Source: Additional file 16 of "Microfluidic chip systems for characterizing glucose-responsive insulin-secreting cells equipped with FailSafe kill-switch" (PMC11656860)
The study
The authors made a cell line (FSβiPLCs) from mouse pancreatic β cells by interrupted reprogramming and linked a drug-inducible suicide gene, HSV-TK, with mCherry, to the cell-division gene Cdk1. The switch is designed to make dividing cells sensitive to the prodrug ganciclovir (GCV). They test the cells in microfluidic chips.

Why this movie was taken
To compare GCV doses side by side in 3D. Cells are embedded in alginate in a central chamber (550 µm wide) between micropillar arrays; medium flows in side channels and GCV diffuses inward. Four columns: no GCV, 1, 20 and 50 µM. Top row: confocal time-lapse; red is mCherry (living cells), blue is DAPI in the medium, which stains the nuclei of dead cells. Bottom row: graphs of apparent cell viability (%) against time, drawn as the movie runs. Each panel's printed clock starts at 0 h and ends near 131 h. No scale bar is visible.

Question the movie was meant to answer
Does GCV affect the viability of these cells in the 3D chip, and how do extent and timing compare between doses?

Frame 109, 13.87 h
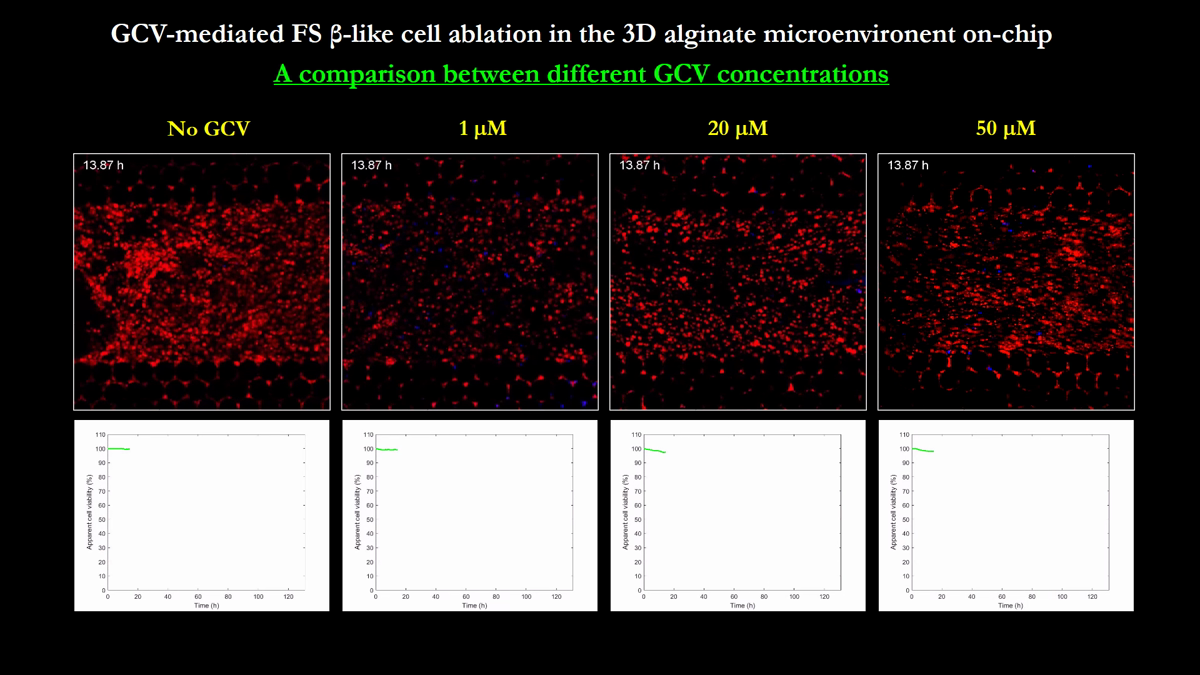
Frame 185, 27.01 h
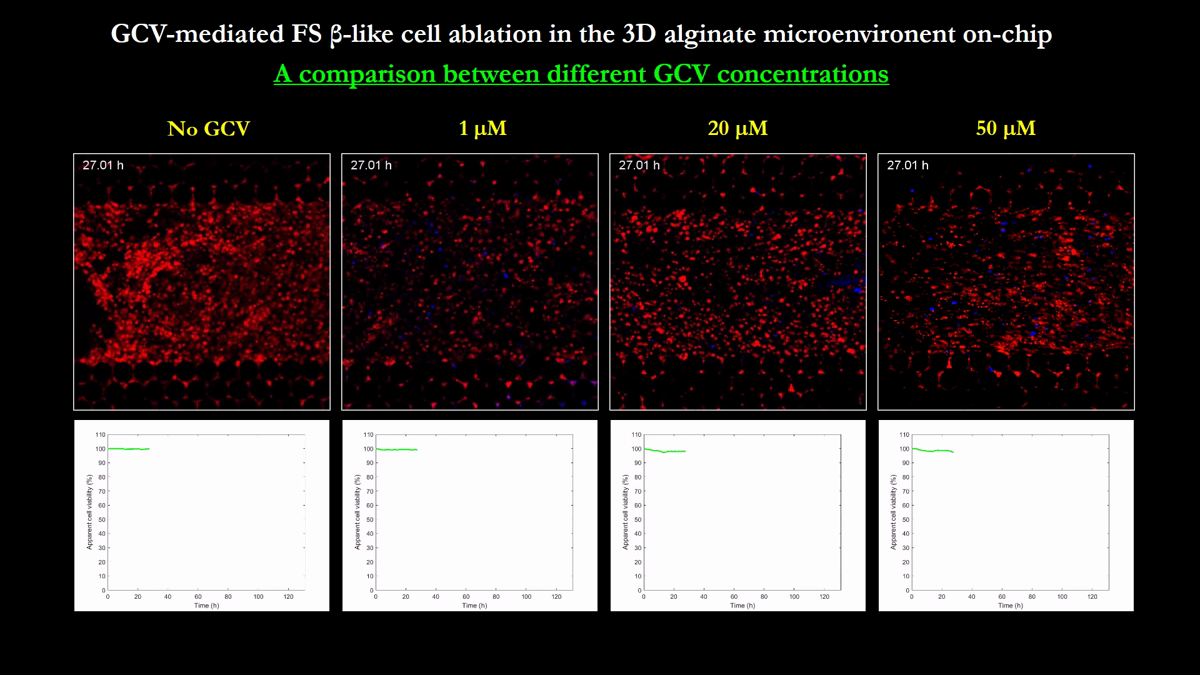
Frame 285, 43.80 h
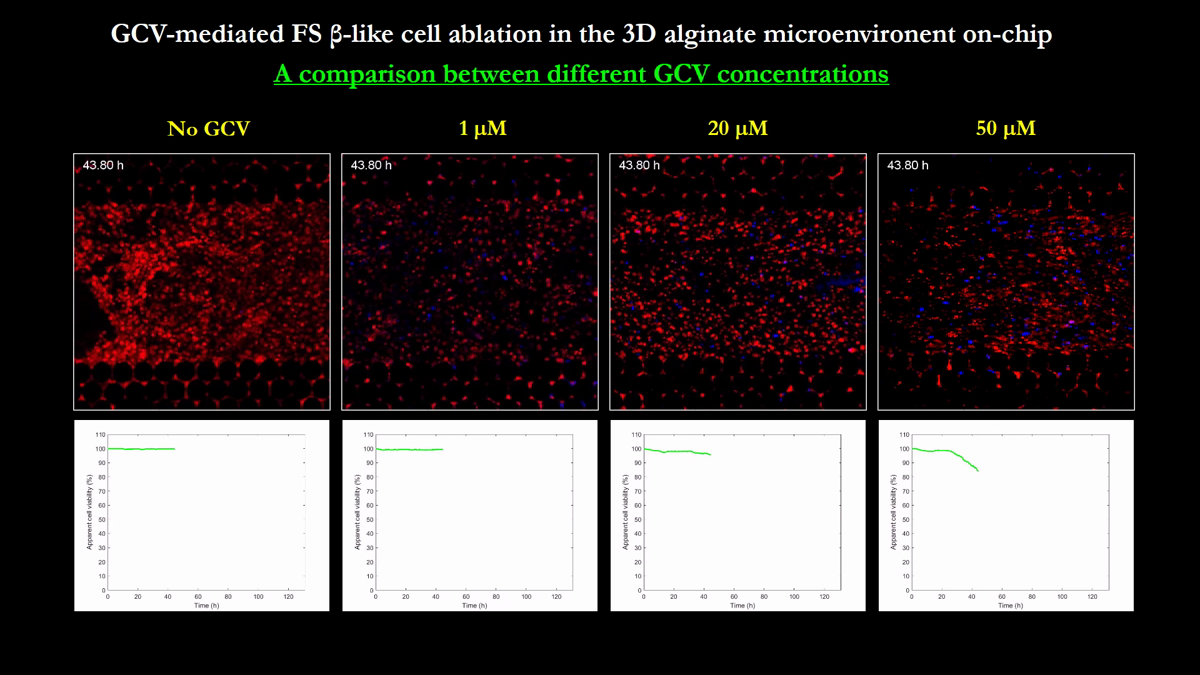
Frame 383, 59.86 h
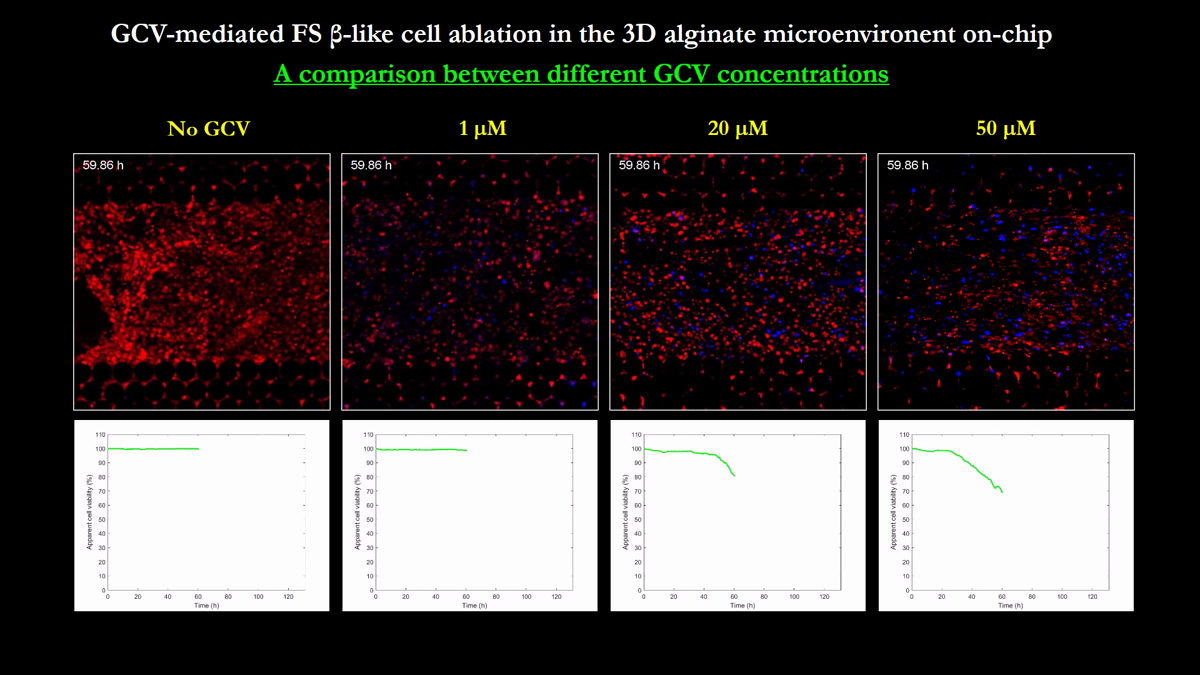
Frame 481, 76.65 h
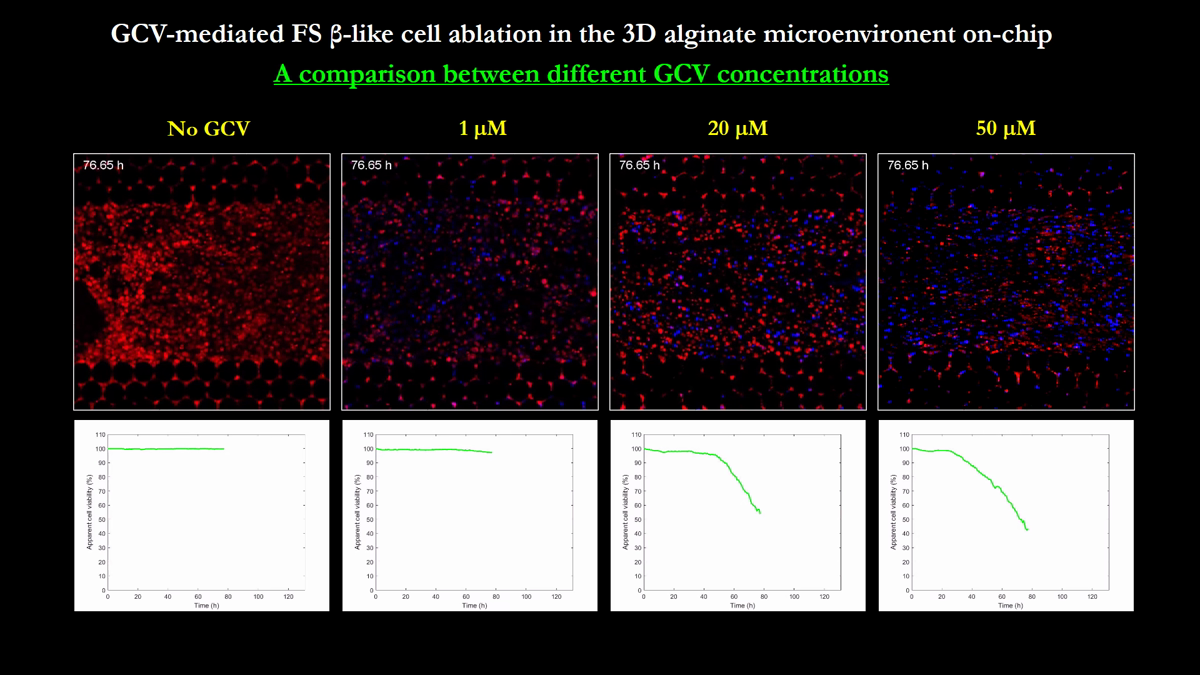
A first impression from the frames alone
The order of reporter loss and DAPI entry seems reversed between the two higher doses. Seen: at 50 µM mCherry area shrinks between about 14 and 44 h, before many nuclei take up DAPI. At 20 µM mCherry is nearly intact as DAPI-positive nuclei accumulate, and by the end about half the mCherry-positive cells also hold DAPI, beyond chance overlap. The notes treat these as two separate mismatches; the contrast between doses is the new point. Inference: a high drug load may stop cycling early and shut off Cdk1-linked mCherry (and so HSV-TK) before death, whereas at 20 µM cells may keep expressing Cdk1 until membranes fail. Arrest in G2 would tend to keep Cdk1 high and early arrest to lower it, so dose could change where cells stop. One chamber per dose, focus drift and different starting brightness are serious alternatives.

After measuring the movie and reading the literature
Reversed death order between drug doses not established
Across the whole field, red fades before the dead-cell dye appears at the highest dose but not at the middle dose, yet the few dying cells that could be followed do not show a reversed order, and about half of the early deaths at the highest dose could not be tested because no red cell was found there beforehand.

What could not be tested comes first. There is one chamber per dose, no constitutive fluorophore and no z-stack, and only part of the deaths could be followed.

FSβiPLCs carry a suicide gene and mCherry linked to Cdk1, so red marks living, cycling cells and DAPI marks leaky ones. The first reader saw red disappear before DAPI at 50 µM but persist alongside it at 20 µM, and suggested that a high drug load switches the reporter off before death.

The whole-field contrast is real. At 50 µM red area halves by 46 h, before DAPI reaches 10% of its final area at 56 h; at 20 µM red holds to about 47 h and then falls as DAPI rises. The authors' curves in Additional files 14 and 15 show it too. It does not follow dose: by my threshold 1 µM is also red-first, though the authors' 1 µM curve is flatter.

At cell level no reversal is established. Of early DAPI entries, 20 of 38 at 50 µM and 19 of 27 at 20 µM were red 12 h before. In these, mean red falls around DAPI entry at both doses, 98 to 62 and 117 to 61. Individually only about 8 of 22 and 11 of 18 lost over 40%. Against this reading, 18 of 38 early deaths at 50 µM had no red beforehand, and 7 followed at 60-75 h declined slowly without a step. Those deaths leave shut-off possible, although red was also sparser there (control points 35% red against 57%).

The early loss at 50 µM is mostly smaller, dimmer objects: their number barely changes from 14 to 44 h while mean area falls 40%. Tracked red cells dim 10-16% per 12 h, against 1-4% at 20 µM and 2-13% at 1 µM. The gel slides about 24 pixels past its pillars, but DAPI nuclei keep their brightness from 42 h, so focus loss is not shown to be the cause. Before 42 h too few nuclei exist to tell.

Late at 20 µM, overlap rises from chance at 90 h to 0.82 against 0.49 at 130 h. In 109 cells blue rises gradually while red falls only from 128 to 104; at 1 µM (n=25) red is lost as blue rises. Slow dye entry is an inference; a jump near 120 h may contribute.

The paper draws each signal in its movies, reports their ratio in Fig. 3f and never compares order. Most likely, about 60%, the reversal comes from comparing areas between single chips. Reporter shut-off is about 20%, and its cause is untested.

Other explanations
1. Reporter shut-off before death at 50 uM (about 20%). For: 18 of 38 early DAPI events had no red 12 h earlier (8 of 27 at 20 uM); red cells dim while DAPI nuclei from 42 h do not; slow decline before entry in 7 events at 60-75 h. Against: the 20 followed early cells did not dim on average in the 12 h before DAPI; 1 uM dims and 20 uM does not; one flow plot gives similar Ki67-positive fractions at day 4 for 20 and 50 uM, 55.2% and 54.4% (Fig. 2f, read from the figure). The red-negative fraction also fits a sparser red field: control points were red-positive in 35% at 50 uM and 57% at 20 uM. Not tested: constitutive protein, Cdk1 or TK level.
2. Focus or out-of-plane gel motion as main cause of the early area loss (about 35%, a part of the favoured explanation). For: gel slide, faster decorrelation, tracked-peak count falling 163 to 71 between 15 and 51 h. Against: DAPI nuclei steady from 42 h; only 5-12 nuclei before that.
3. Bleaching or chip settings as main cause (about 20%, also part of the favoured explanation). For: starting median peaks differ, 132, 130 and 194 at 50, 1 and 20 uM. Against: control starts at 134 and loses only 3-5% per 9 h. Not tested: laser settings.
4. Gain or focus change behind the late 20 uM overlap (about 25%). For: a jump near 120-122 h; old DAPI nuclei also brighten, 129 to 146. Against: blue in the 109 red cells rises about seven-fold, beginning before the jump.

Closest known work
Nearest: PMC11656860 (source, opened): same chambers, red and blue areas plotted separately per dose in Additional files 14 and 15. Left as new: only the explicit comparison of order, which the cell-level test does not establish. PMC4496231 (opened, keyword passages): DAPI entry is a late event and some DAPI-excluding cells are already committed to die; same principle, different markers (mitochondrial, caspase-gated dye), no Cdk1 reporter or GCV. PMC8834506 (opened, keyword passages): thymidine-kinase safety switch in neural cells; no reporter-versus-dye time-lapse in the passages found. PMC5007472 (abstract only): perfused propidium iodide timing in bacteria. PMC8160354 (abstract only): FailSafe TK linked to cyclin D1. My searches found no report of dose-dependent order of Cdk1-reporter loss and DAPI entry under GCV; the search covers openly licensed titles and abstracts only.

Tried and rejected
Looped or duplicated frames behind the flat 20 uM red curve: none found. Saturation hiding red loss at 20 uM: at most 0.2% of pixels. Global registration suggested dead nuclei leave the 50 uM plane quickly; local tracking did not bear that out, so it is not used as evidence. Its red timing is quoted only as a cross-check. First tracking script failed on syntax. Simple z-turnover at 50 uM: lost 0.03-0.15, gained 0.02-0.06 per 9 h, asymmetric, so turnover alone does not explain the loss. My earlier wording that red drops at DAPI entry 'in individual cells' was too wide: it holds for the mean, and for about 8 of 22 and 11 of 18 cells by a 40% criterion.

